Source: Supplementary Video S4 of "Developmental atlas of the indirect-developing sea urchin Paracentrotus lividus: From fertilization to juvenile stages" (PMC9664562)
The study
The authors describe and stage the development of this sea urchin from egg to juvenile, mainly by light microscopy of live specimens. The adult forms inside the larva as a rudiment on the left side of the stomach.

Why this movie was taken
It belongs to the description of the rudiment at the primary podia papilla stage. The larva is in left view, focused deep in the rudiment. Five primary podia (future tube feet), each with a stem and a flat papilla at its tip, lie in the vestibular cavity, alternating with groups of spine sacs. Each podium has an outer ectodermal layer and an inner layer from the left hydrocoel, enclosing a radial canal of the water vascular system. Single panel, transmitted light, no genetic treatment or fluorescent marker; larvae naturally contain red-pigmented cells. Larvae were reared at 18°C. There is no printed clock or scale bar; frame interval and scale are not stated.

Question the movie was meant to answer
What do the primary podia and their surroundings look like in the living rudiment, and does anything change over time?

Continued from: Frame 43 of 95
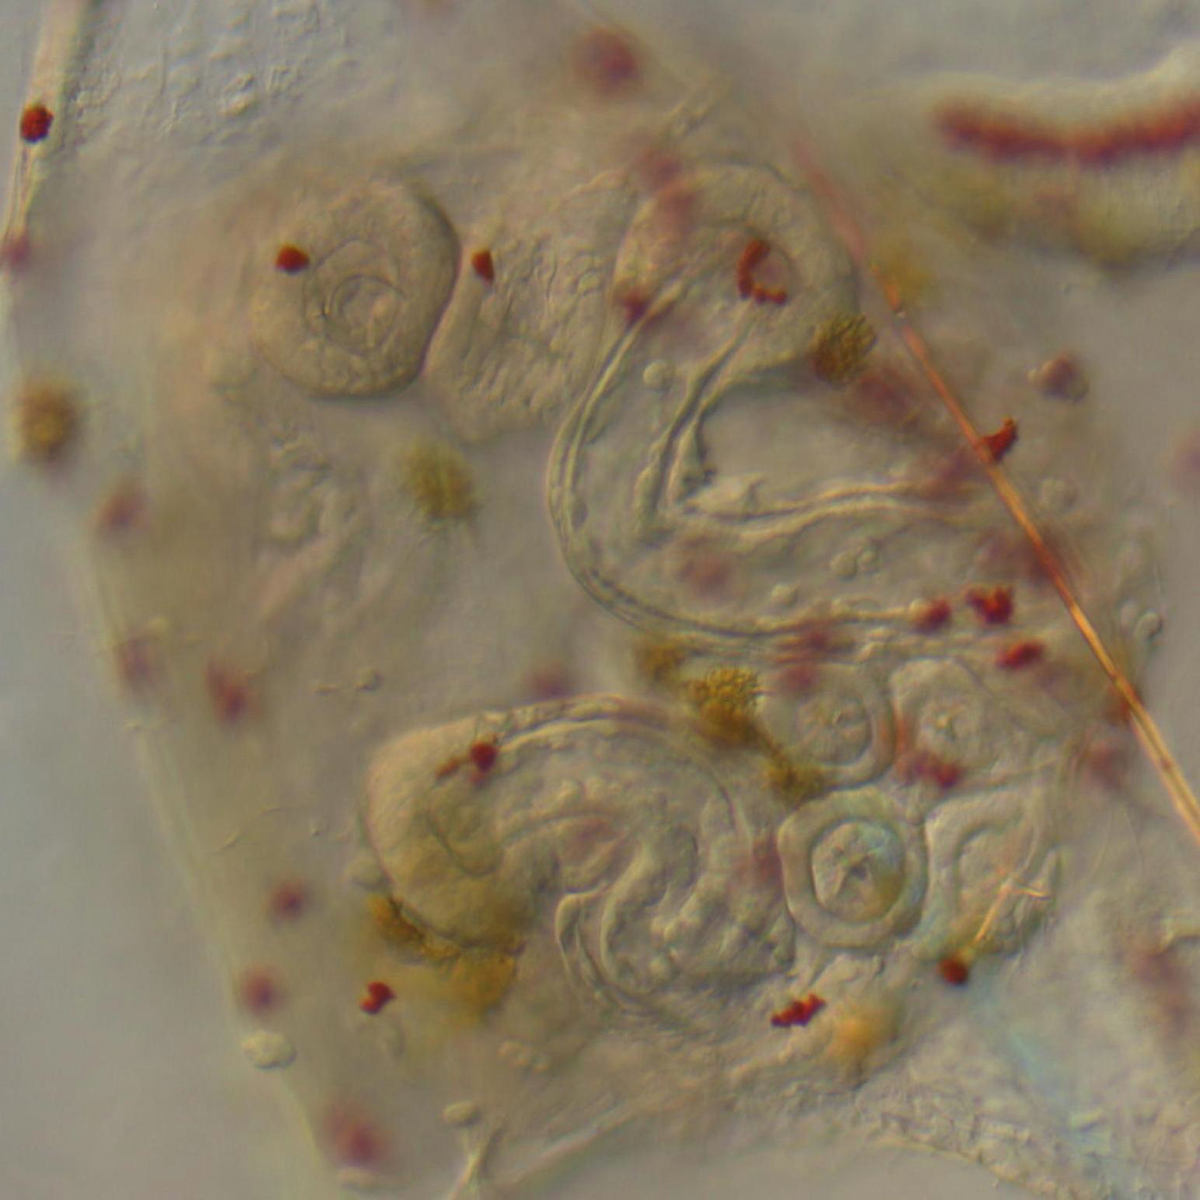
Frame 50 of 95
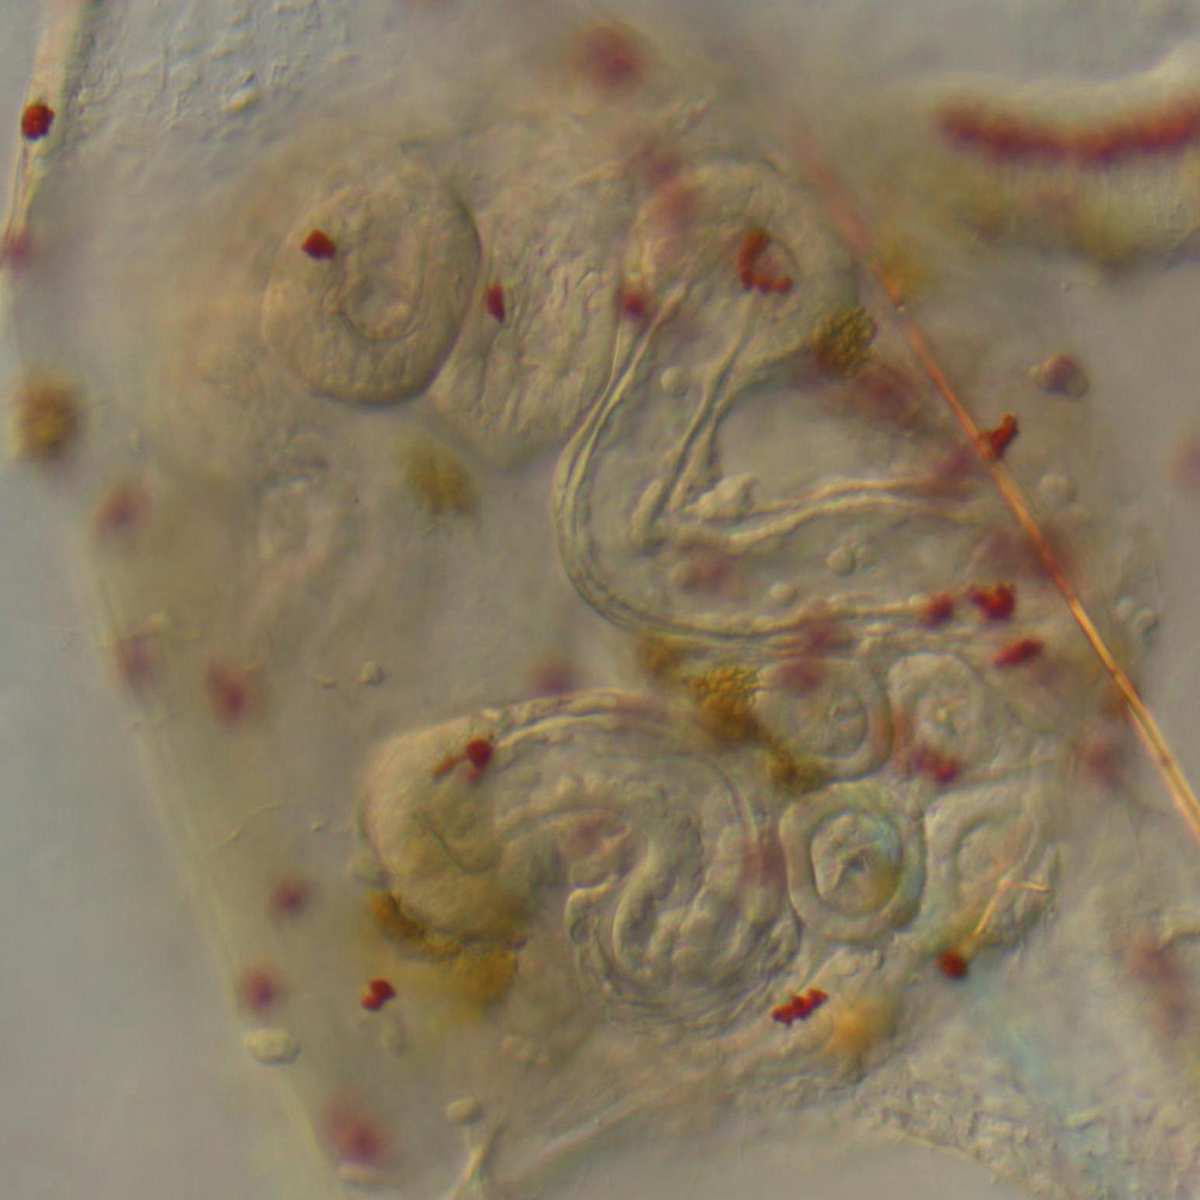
The neighbour of the bent podium has reversed and reaches into the vestibular cavity again. Its tip and pigment cell advance together, fastest early to mid-interval, then stall, and the end eases slightly back. A spicule sharpens briefly during the advance and fades, so some tilting through focus accompanies the likely extension.

The leftmost podium shifts steadily toward this neighbour, carrying its pigment cell. Its nested round profiles open into an elongated U, as expected if the inner tube is turning from an end-on toward a more oblique view. This supports the earlier suspicion that bending or rotation accounts for much of its apparent withdrawal.

In the bent podium, the round body drifts sideways by about as much as the distal walls, so net flow there has probably stopped. The neighbour's re-extension therefore has no visible matching outflow from this canal, which weakens the idea of direct fluid exchange between them; local muscle relaxation or another fluid source could suffice. The curled podium edges outward slightly as its basal folds rearrange.

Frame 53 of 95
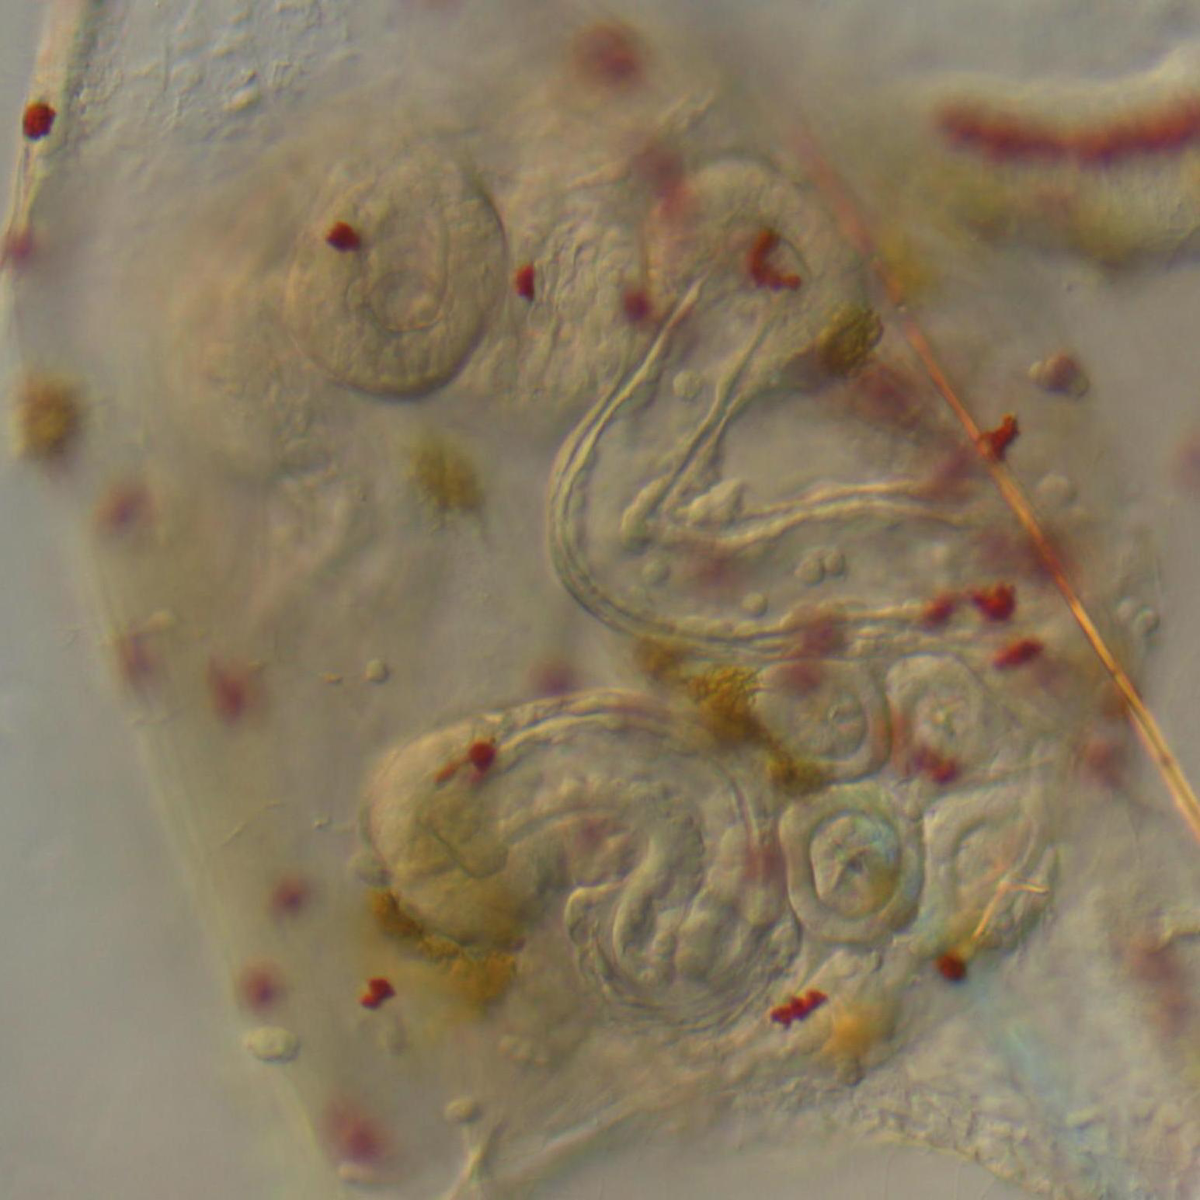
The bent podium's canal is filling again from the base, while its neighbour goes back to withdrawing. Small round bodies in the proximal stem shift together toward the bend, mostly in the first step, although the walls and basal pigment cells beside them hardly move. Another body emerges from beside a blurred pigment cell at the bend, having moved the same way by a similar amount, so it was carried rather than simply focused on. This shared movement supports coelomocytes carried by bulk fluid. Beyond the bend, the single round body moves only about as far as its walls, so the flow probably does not reach the tip. The mid-stem shifts toward the neighbour as the distal end swings away, but the stem lengthens little, so this inflow is small.

The neighbour's tip draws back and fades while surface texture sharpens around its pigment cell, so it is tilting as well as shortening. Its pigment cell also moves sideways, in step with the leftmost podium's, perhaps because the two press on each other. Inflow coinciding with withdrawal revives possible fluid exchange without proving it. The curled podium and spine sacs barely change.

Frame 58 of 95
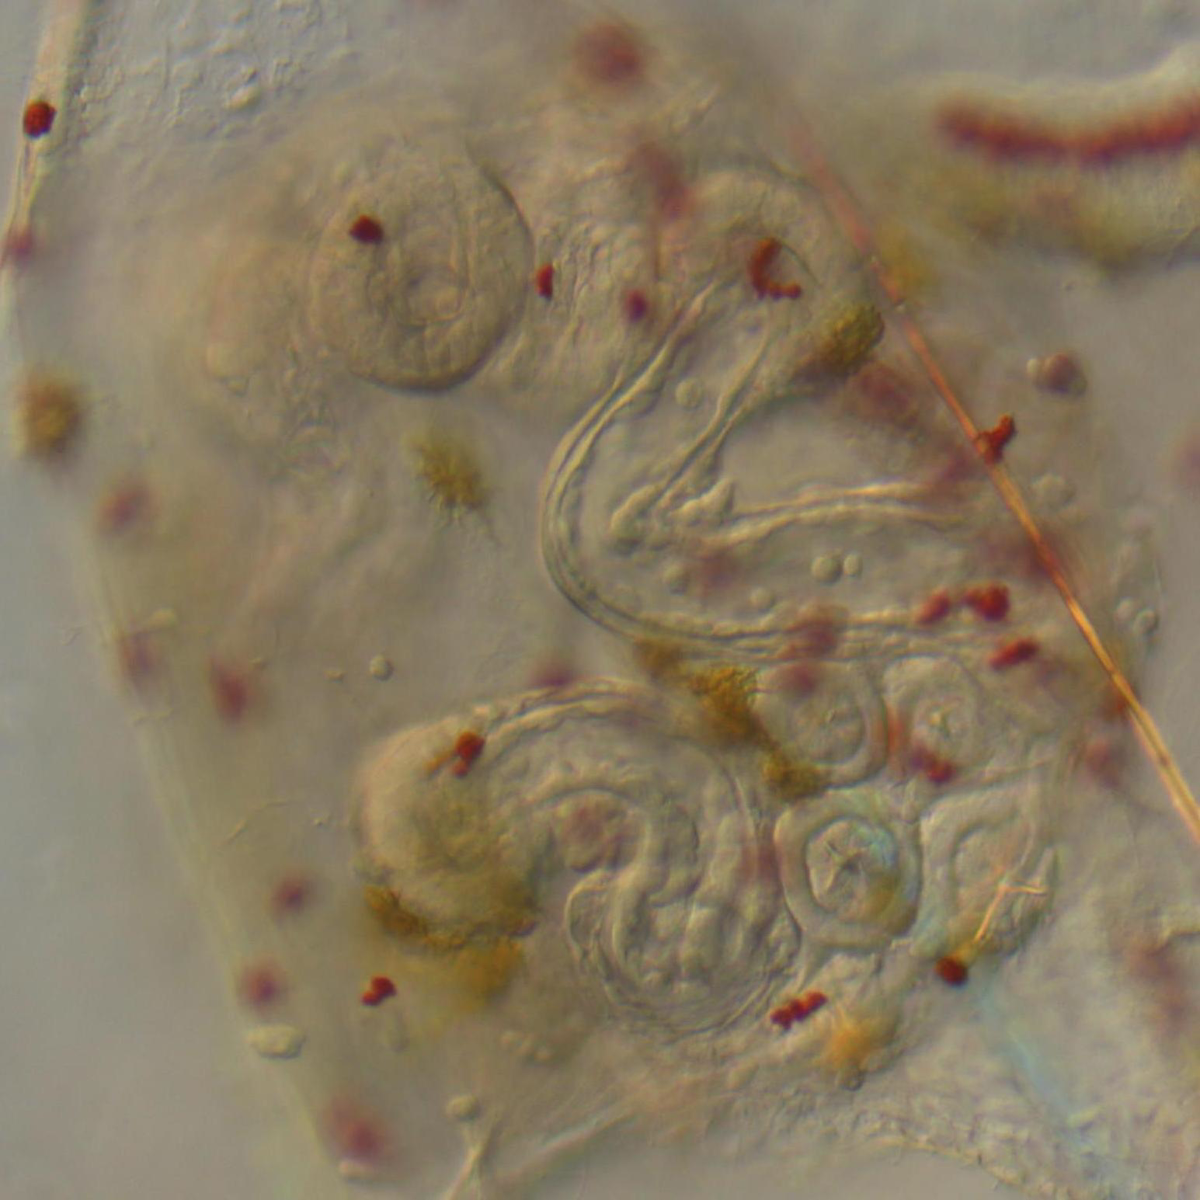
Fluid in the bent podium's proximal canal has probably reversed and now drains toward the base. The body inside the bend, the one farther along the stem and the pair nearer the base all shift baseward, while the mid-stem walls and nearby pigment cells move slightly the opposite way or stay, so the wall cannot be carrying them. The stem stays long and its bow and inner corner still shift outward despite this outflow. Flow and stem length are therefore not locked together step by step; uneven contraction of the lining may also be shaping the bend. The body beyond the bend moves only slightly.

The leftmost podium swings toward its neighbour, and both pigment cells travel together by similar amounts, then nearly stop. The pigment cell on the facing flank of the bent podium holds still, so the neighbour between them is probably being squeezed. Inside the leftmost podium the U closes into nested loops again, meaning it has turned back toward an end-on view.

The curled podium edges outward as an inner fold rounds into a loop. It could be receiving displaced fluid, but no connection is visible.

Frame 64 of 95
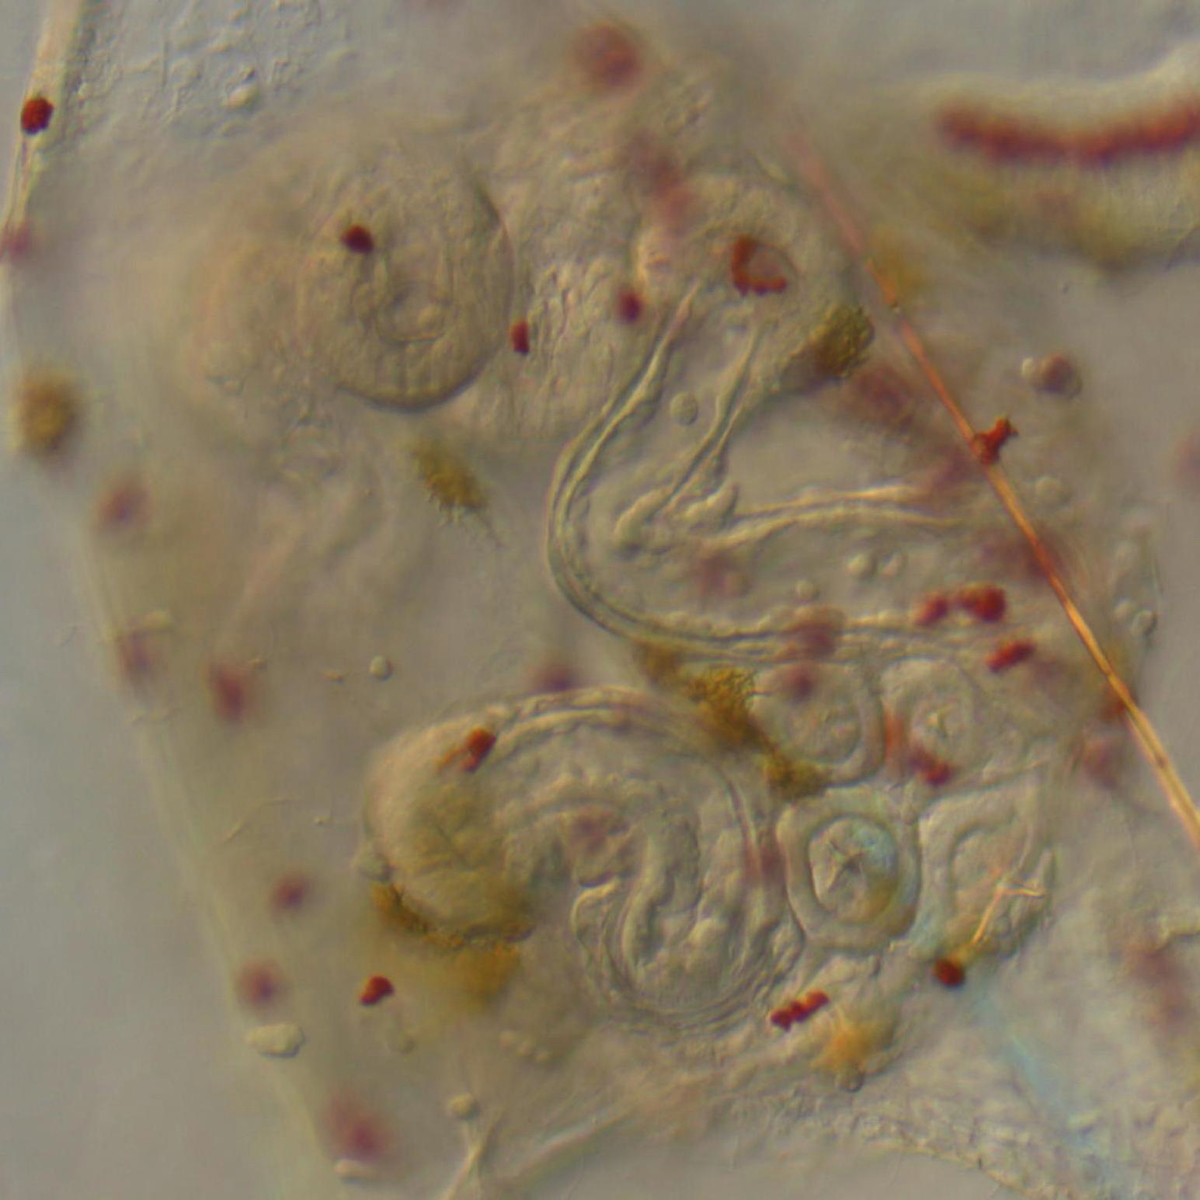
The neighbouring podium has reversed and is reaching into the vestibular cavity again, while the bent podium's proximal canal keeps draining toward the base. The neighbour's pigment cell advances steadily, slowing slightly at the end, and travels several times further than the leftmost podium's. The leftmost podium now swings back away from it, so their paired motion has ended and simple squeezing cannot explain the advance. Relaxation of the lining muscle and fluid entering the canal more likely lengthen the neighbour, though some rotation may contribute.

In the bent podium, the pair of round bodies and the one ahead of it move baseward together past a nearly still wall. The body beyond the bend makes a smaller baseward move early, then almost stops, while the stem's outward bow eases slightly. This outflow coincides with the neighbour's extension, unlike its previous re-extension, so fluid exchange regains support without being shown. The curled podium draws in slightly; the spine sacs hold still.

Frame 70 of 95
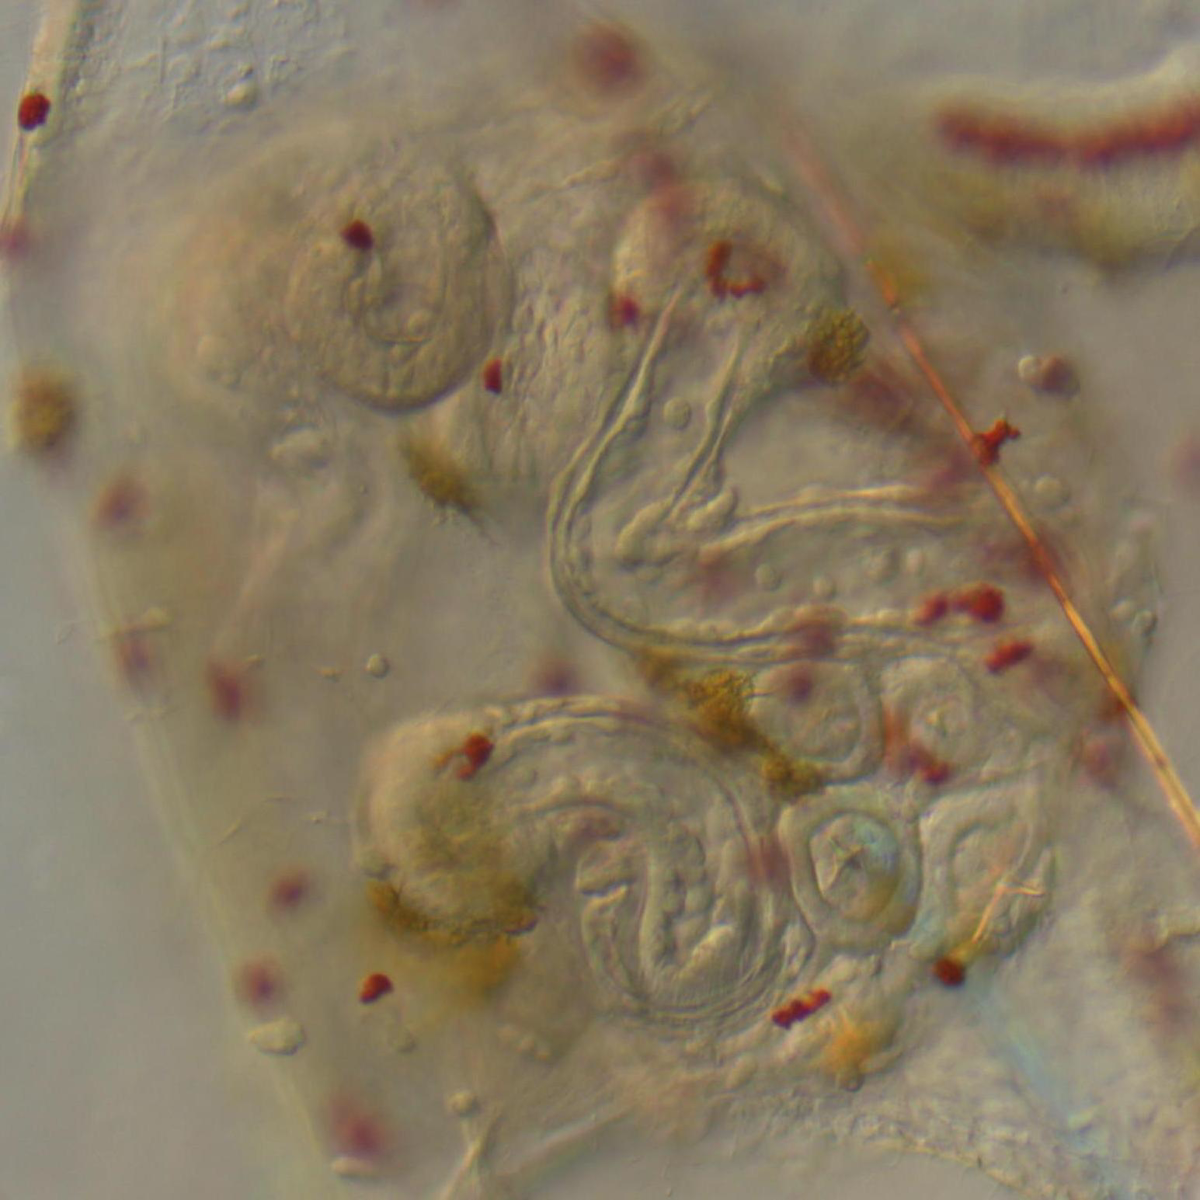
The neighbouring podium is still reaching into the vestibular cavity while fluid in the bent podium's proximal canal probably keeps draining toward the base. The neighbour's pigment cell advances, more slowly toward the end, and its flank comes up to a granular pigmented patch in the cavity. The patch itself hardly moves, as when this podium withdrew past it earlier, so it probably lies on another surface rather than on the advancing end. The advance may combine extension with some rolling of the outer ectoderm.

In the bent podium, the pair of round bodies and the one ahead of it shift baseward together past a nearly still wall. The body that had sat inside the bend has passed behind a blurred pigment cell and comes out on its basal side, so it is being carried baseward too. The distal end now swings toward the neighbour with the single round body, while the mid-stem stays put, so bending has moved to the distal stem. Its pigment cell travels further than the nearby tissue, which suggests rotation too.

Outflow and the neighbour's movement still coincide, so fluid exchange remains possible. The leftmost podium nearly holds its position; the curled podium bulges slightly as its inner folds rearrange.

